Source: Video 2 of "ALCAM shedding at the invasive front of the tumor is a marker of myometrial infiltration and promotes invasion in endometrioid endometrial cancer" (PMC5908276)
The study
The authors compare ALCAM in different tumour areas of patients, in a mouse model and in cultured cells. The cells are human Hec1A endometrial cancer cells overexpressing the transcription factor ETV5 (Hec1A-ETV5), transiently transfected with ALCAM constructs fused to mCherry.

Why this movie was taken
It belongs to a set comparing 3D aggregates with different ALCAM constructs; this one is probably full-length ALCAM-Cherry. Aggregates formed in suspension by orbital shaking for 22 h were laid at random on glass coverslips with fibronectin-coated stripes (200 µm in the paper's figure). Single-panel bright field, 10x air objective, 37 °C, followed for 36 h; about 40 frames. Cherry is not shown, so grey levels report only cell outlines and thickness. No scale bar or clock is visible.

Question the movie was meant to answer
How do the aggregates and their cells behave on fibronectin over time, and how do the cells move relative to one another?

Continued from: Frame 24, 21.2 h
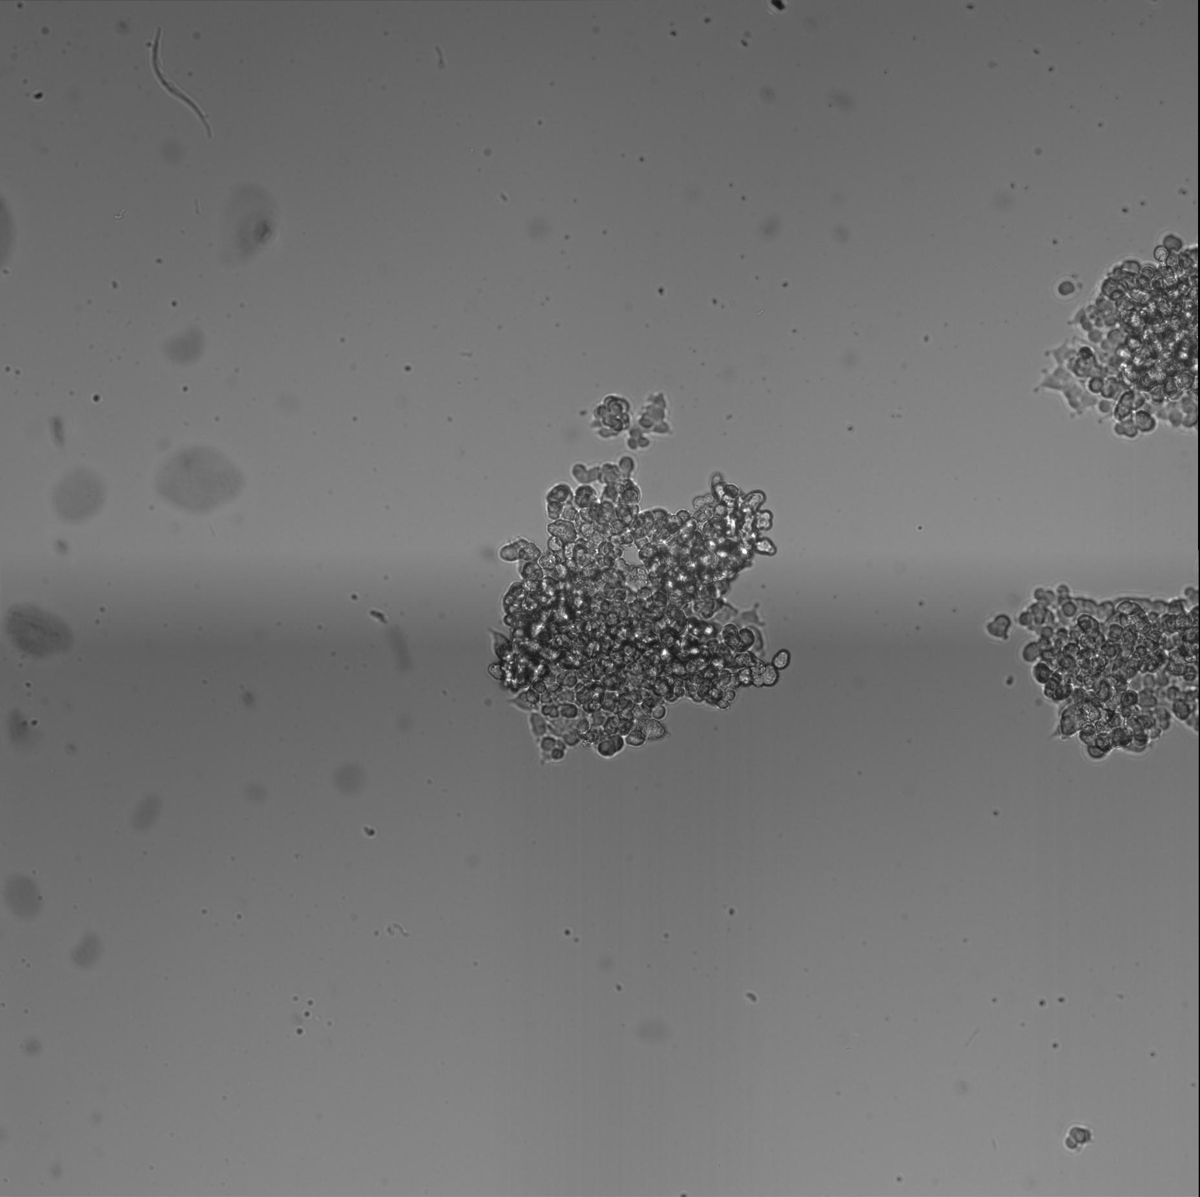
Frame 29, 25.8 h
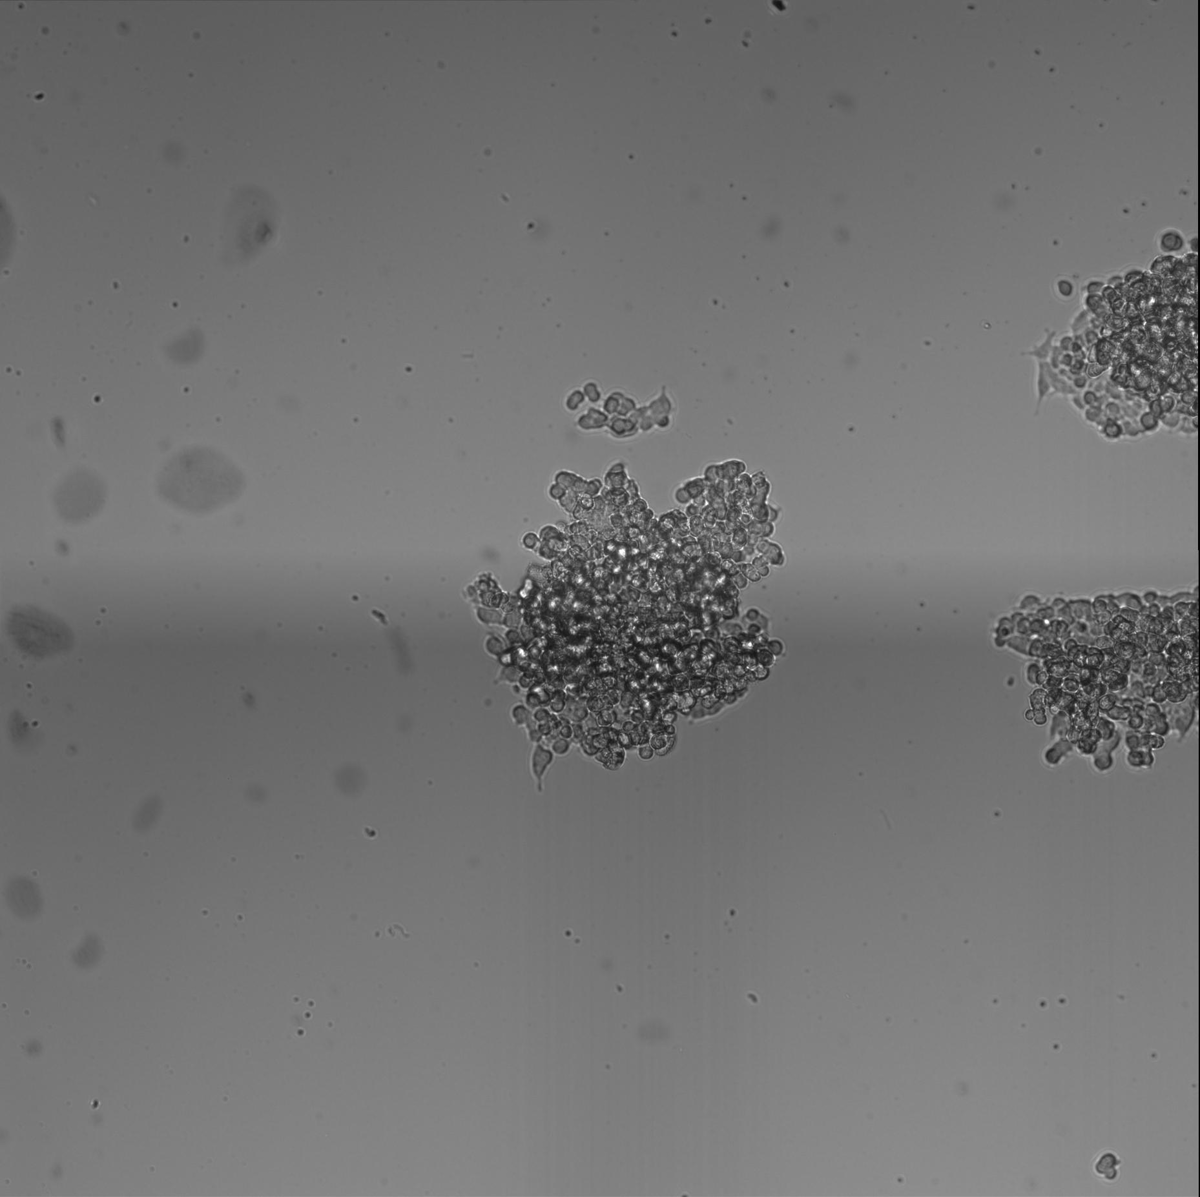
Cohesion recovers ground, while anchored cells give the aggregates fixed points to pull against or gather around. At the lower-right aggregate, the leader barely moves, but border cells extend toward it from 22.2 h and by 25.8 h fill the gap, forming a broad point. Followers have caught up with a stationary leader, so the advance is collective but intermittent; renewed cell-cell contacts probably hold it.

In the central aggregate, the internal gap closes by about 23 h, which shows the tearing was reversible. Its upper-right lobe changes from bright, probably raised cells to a broader, thinner group in focus by 25.8 h, consistent with settling and gaining grip. A short row of cells juts from the left at 24.0 h and is then largely drawn back, whereas the tapered cell at the lower left keeps its place and is drawn out again. The two detached upper clusters join, then loosen into a straggling group with separate round cells.

The upper-right skirt narrows into star-shaped cells with long processes, probably stretched between substrate anchors and the cohesive body; they have not scattered. A lone cell just outside this border stays round and in place throughout; it drifted in as part of a floating pair at about 18 h, so it is not an escapee and has not yet gripped firmly.

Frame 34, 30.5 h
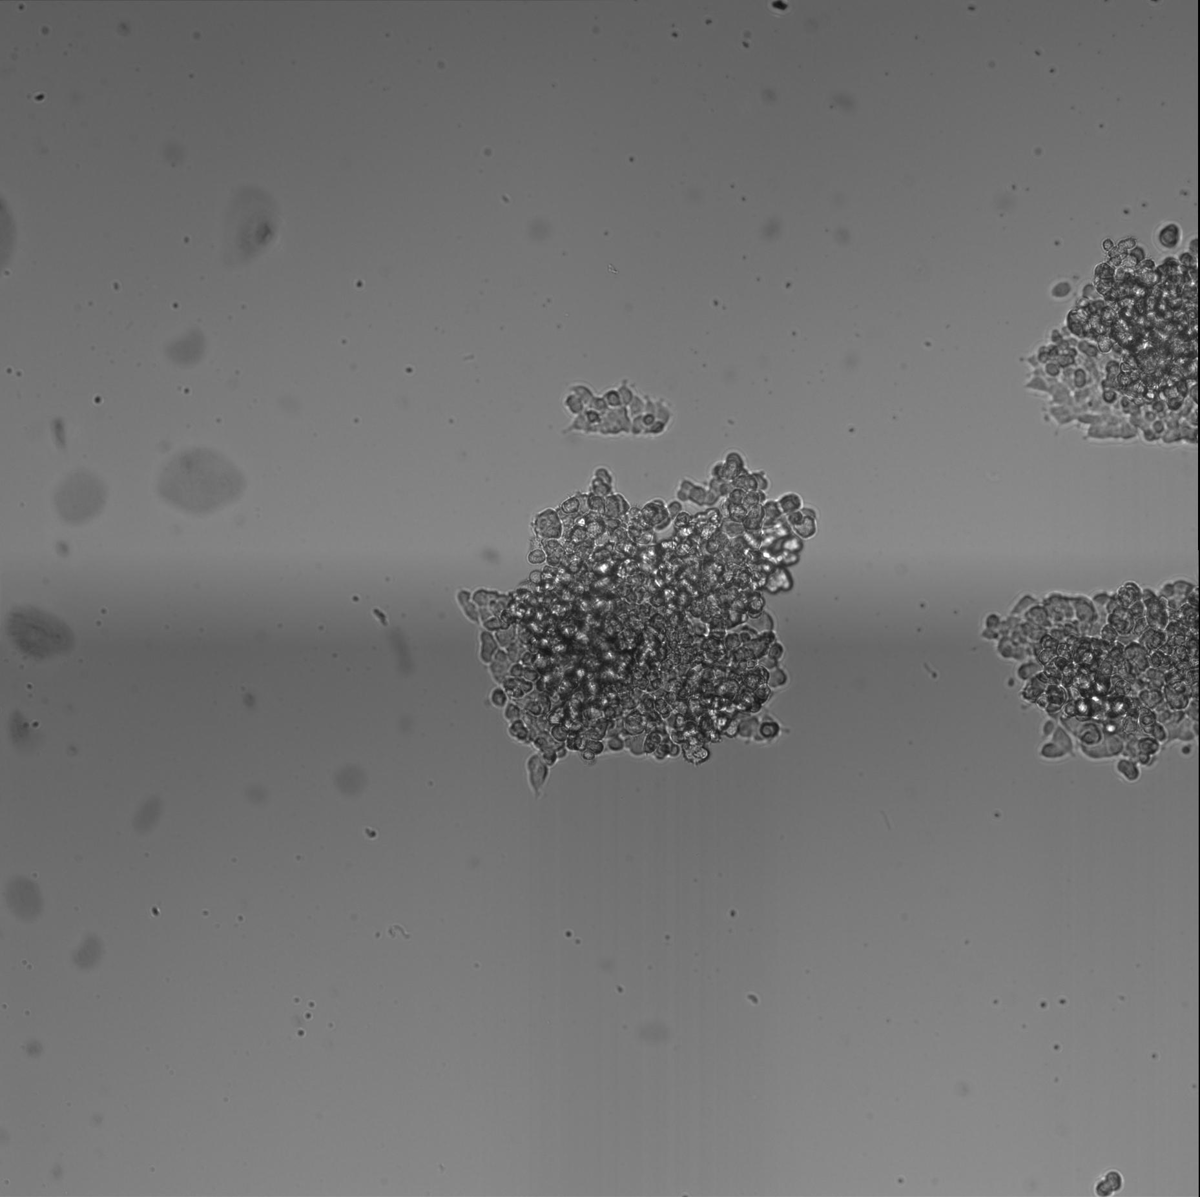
Grip and cohesion now work together more than against each other: cells flatten onto the substrate and stay joined. The detached group above the central aggregate shows this best. Its straggling round cells draw together by about 27.7 h, then by 30.5 h form a thin, continuous patch with small spikes at its edge. Renewed cell-cell contacts probably closed the gaps while integrin-based protrusions spread the cells, without return to the parent aggregate.

The substrate pattern now shows through the cells. The star-shaped cells of the upper-right aggregate are joined by a broader flattened fringe, whose straight lower border stops almost level with that of the patch. The central and lower-right aggregates straighten along a second, parallel lower limit. Between the two lies a band where the central aggregate's cells stay round or raised. This is what integrin grip limited to fibronectin stripes would produce, with the patch on one stripe, the main body on the next and its upper lobes over the gap. At the lower-right aggregate, the round-celled fingers below merge into a margin with flattened cells, while its leading point holds almost the same position.

The central aggregate fills its upper notch by 27.7 h and broadens to the right. Its upper-right rows splay, opening a gap that has largely closed by 30.5 h, and a bright, probably raised cluster bulges from the right border from 27.7 h.

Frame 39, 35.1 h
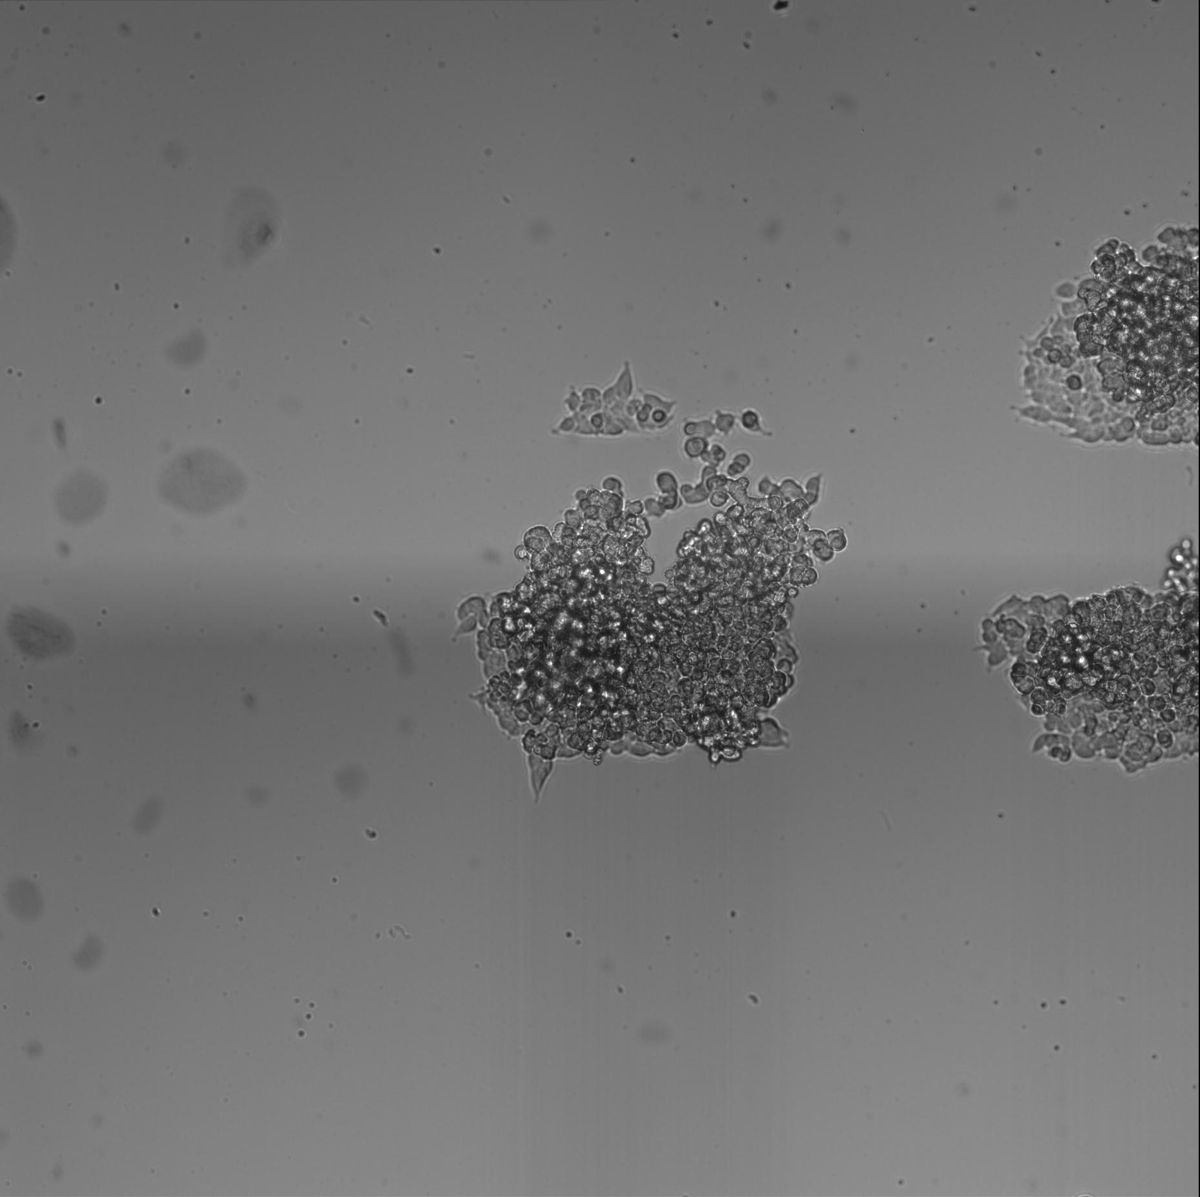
Spreading now differs by place: anchored groups consolidate as sheets, while the upper-right lobe of the central aggregate, probably lying over the poorly adhesive gap between stripes, loosens into strings of cells. A space opens between this lobe and its neighbour and becomes a deep cleft by 35.1 h, probably as traction pulls apart weakly held contacts. From 32.3 h, cells extend from the lobe's top. By 33.2 h one pointed cell stands alone beyond it, level with the detached patch, where substrate grip is available. It then holds that position while others follow, and by 35.1 h a broken chain of mostly round cells reaches nearly to it and to the patch. This resembles the stationary leader at the lower right: an anchored cell that neighbours catch up with. The patch has not moved, but one of its cells extends a long point away from the parent aggregate.

The bright bulge on the right flattens into focus by 32.3 h, swells outward again at 34.2 h and is mostly drawn in by 35.1 h, so raised cells settle only intermittently. The tapered lower-left cell lengthens, still attached.

The upper-right aggregate's fringe becomes a broader, continuous sheet with pointed corners. The lone cell outside its border has flattened and the border has almost reached it. The lower-right margin fills in behind a nearly stationary leading point. Spreading is largely collective, with local dispersal; bright field cannot assign this cohesion to ALCAM.

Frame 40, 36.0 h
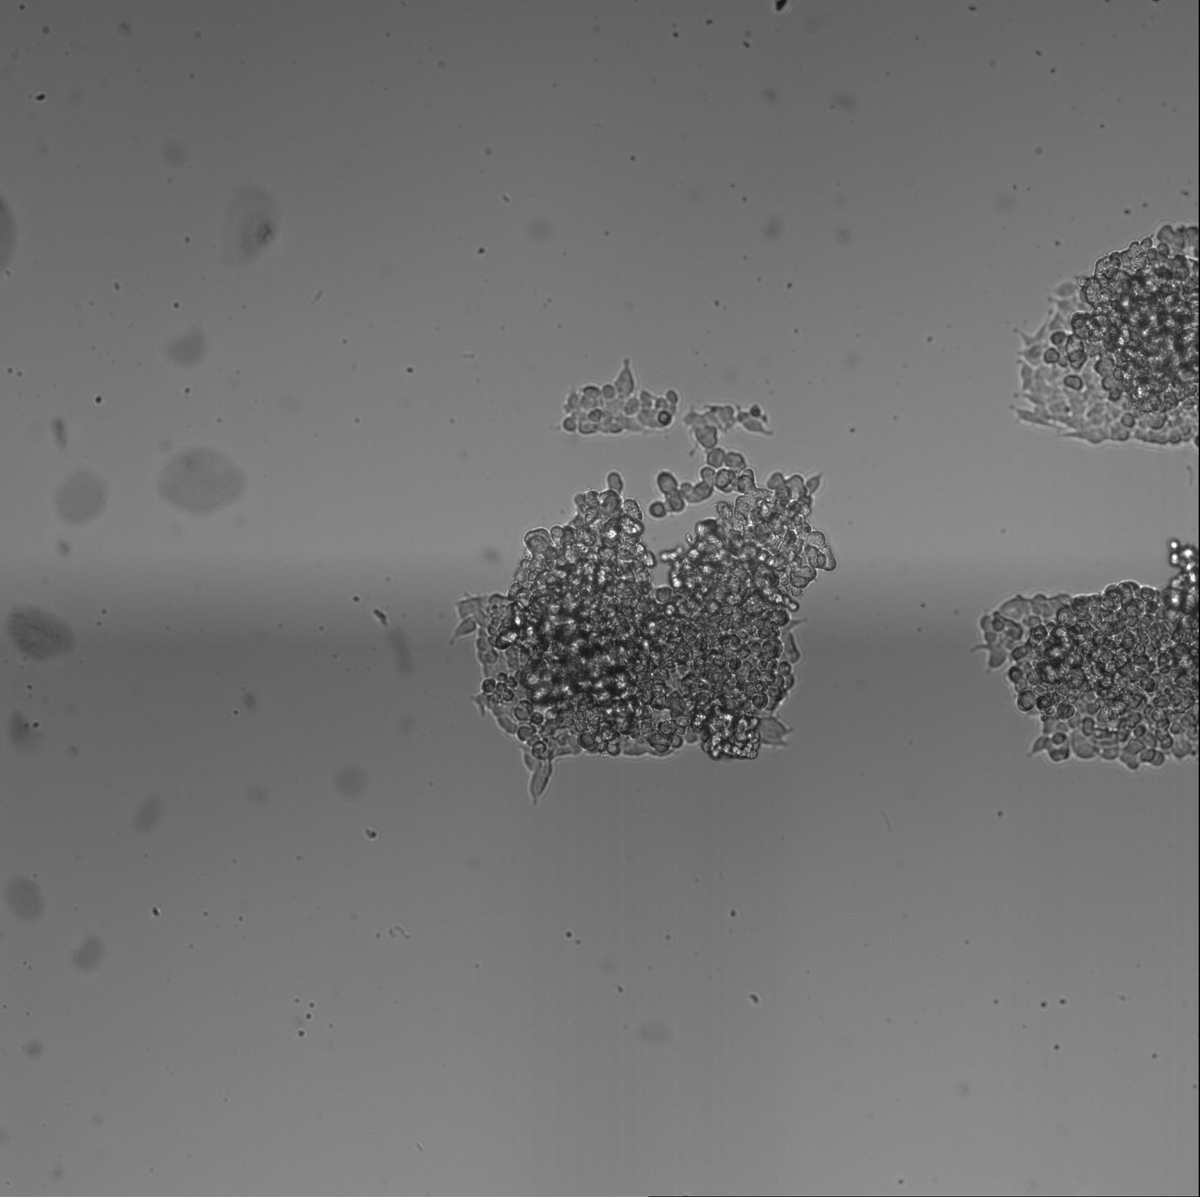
Cohesion regains part of the upper-right lobe of the central aggregate in the last hour. The broken chain becomes a nearly continuous column, and its far cells flatten into a small angular group around the once-solitary pointed cell. These cells probably renew contacts and grip fibronectin on the patch's side of the gap, whereas those still between the stripes stay round. That tempers my reading of local dispersal: the strings can reconnect, and can bridge ground that holds single cells poorly. The lobe also draws in the round pair on its right, and bright, probably raised cells bulge into the cleft and narrow it, though it stays open above.

Spreading remains reversible too: several cells of the detached patch round up and its short side spikes are lost, but the long point facing away from the parent persists, and the patch stays together and just short of the chain. The other aggregates keep their anchored fringe and stationary leading point, while the lower-right body comes into focus, consistent with settling.

Over 36 h, these aggregates mostly fuse, tear, rejoin and spread as groups, with little sustained single-cell escape. Attributing this to ALCAM needs comparison with the other constructs.

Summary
Two adhesion systems compete in these clusters of human endometrial cancer cells: cell-cell contacts, probably cadherins plus ALCAM, hold cells together, while integrins on fibronectin let actin pull them outward. At 0 h all cells are round and cohesion dominates. By 7.4 h the two lower-right clusters have fused, the central aggregate has drawn in its corners, and the upper-right one is sending out thin processes; a small group led by a pointed cell has left the central aggregate and rounded up again. By 12 h, flattened, pointed cells anchor the borders. By 21.2 h traction, helped by loose packing, probably opens gaps in the central aggregate and detaches small clusters; the gaps later close, and the clusters rejoin into a patch that is flat by 30.5 h. By then flattened cells end along straight, parallel limits that fit the fibronectin stripes. From 32 h a chain of mostly round cells grows from the central aggregate toward the patch's level, while a cleft opens behind it. By 36 h the central aggregate's footprint is about 3.6 times larger, and the aggregates remain thick, cohesive masses.

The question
On this substrate the aggregates stay cohesive, spread slowly and patchily, and move mainly as groups that tear apart and rejoin; the 21.2 and 30.5 h frames show detachment and re-gathering, and 36.0 h shows a chain and fringes that remain connected. The leader at the lower-right border gains only about one cell diameter from 12 to 36 h and is caught up by its neighbours, so the advance is intermittent. Sustained single-cell escape is rare: one spindle-shaped cell left the lower-right border at about 11 h and reached the edge of the view by about 15 h, and the pointed cell that left the chain at 33.2 h was rejoined by 36 h. The movie answers the descriptive question clearly, but paths of individual cells inside the thick masses only partly. The two sister movies behave differently. In both, flattened cells surround the aggregates within 2 to 4 h, and isolated spindle cells scatter, most in the one that file order makes ALCAM without its tail. Covered area by 3.7 h grows 1.2-fold here against 1.6-fold (probably Cherry only) and 1.9-fold (probably tail-less); by 36 h 3.0-fold against 3.3- and 4.5-fold. This fits full-length ALCAM slowing dispersal, but there is one field per construct, the aggregates differ in size and landing place, construct identities rest on file order, and Cherry is not shown, so it does not prove it.

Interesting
1. Hidden fibronectin stripes shape much of the behaviour. The patch and upper-right fringe share nearly the same straight lower limit, and the central and lower-right aggregates share another. The implied stripe and gap, each about ten cell diameters wide, nearly match those outlined by cells in the probable tail-less sister movie. Most cells over the gap stay round, and the chain's far cells flatten only at the patch's level. Cohesion may carry cells across poorly adhesive gaps, and some tearing may reflect this geometry. Fairly sure of the stripes, with a few pointed cells beyond the edges; less sure of the tearing. Label the fibronectin and repeat.

2. Leaders barely move while followers retreat and return. This happens at the lower-right border and again with the pointed cell beyond the chain, so a leader may be an anchor that guides neighbours rather than a tow. Moderate to low confidence; use traction-force microscopy and ablate the leader.

3. The central aggregate's footprint grows severalfold without obvious thinning at its core. Division may add to settling and spreading. Low confidence; count labelled nuclei with and without a proliferation block.

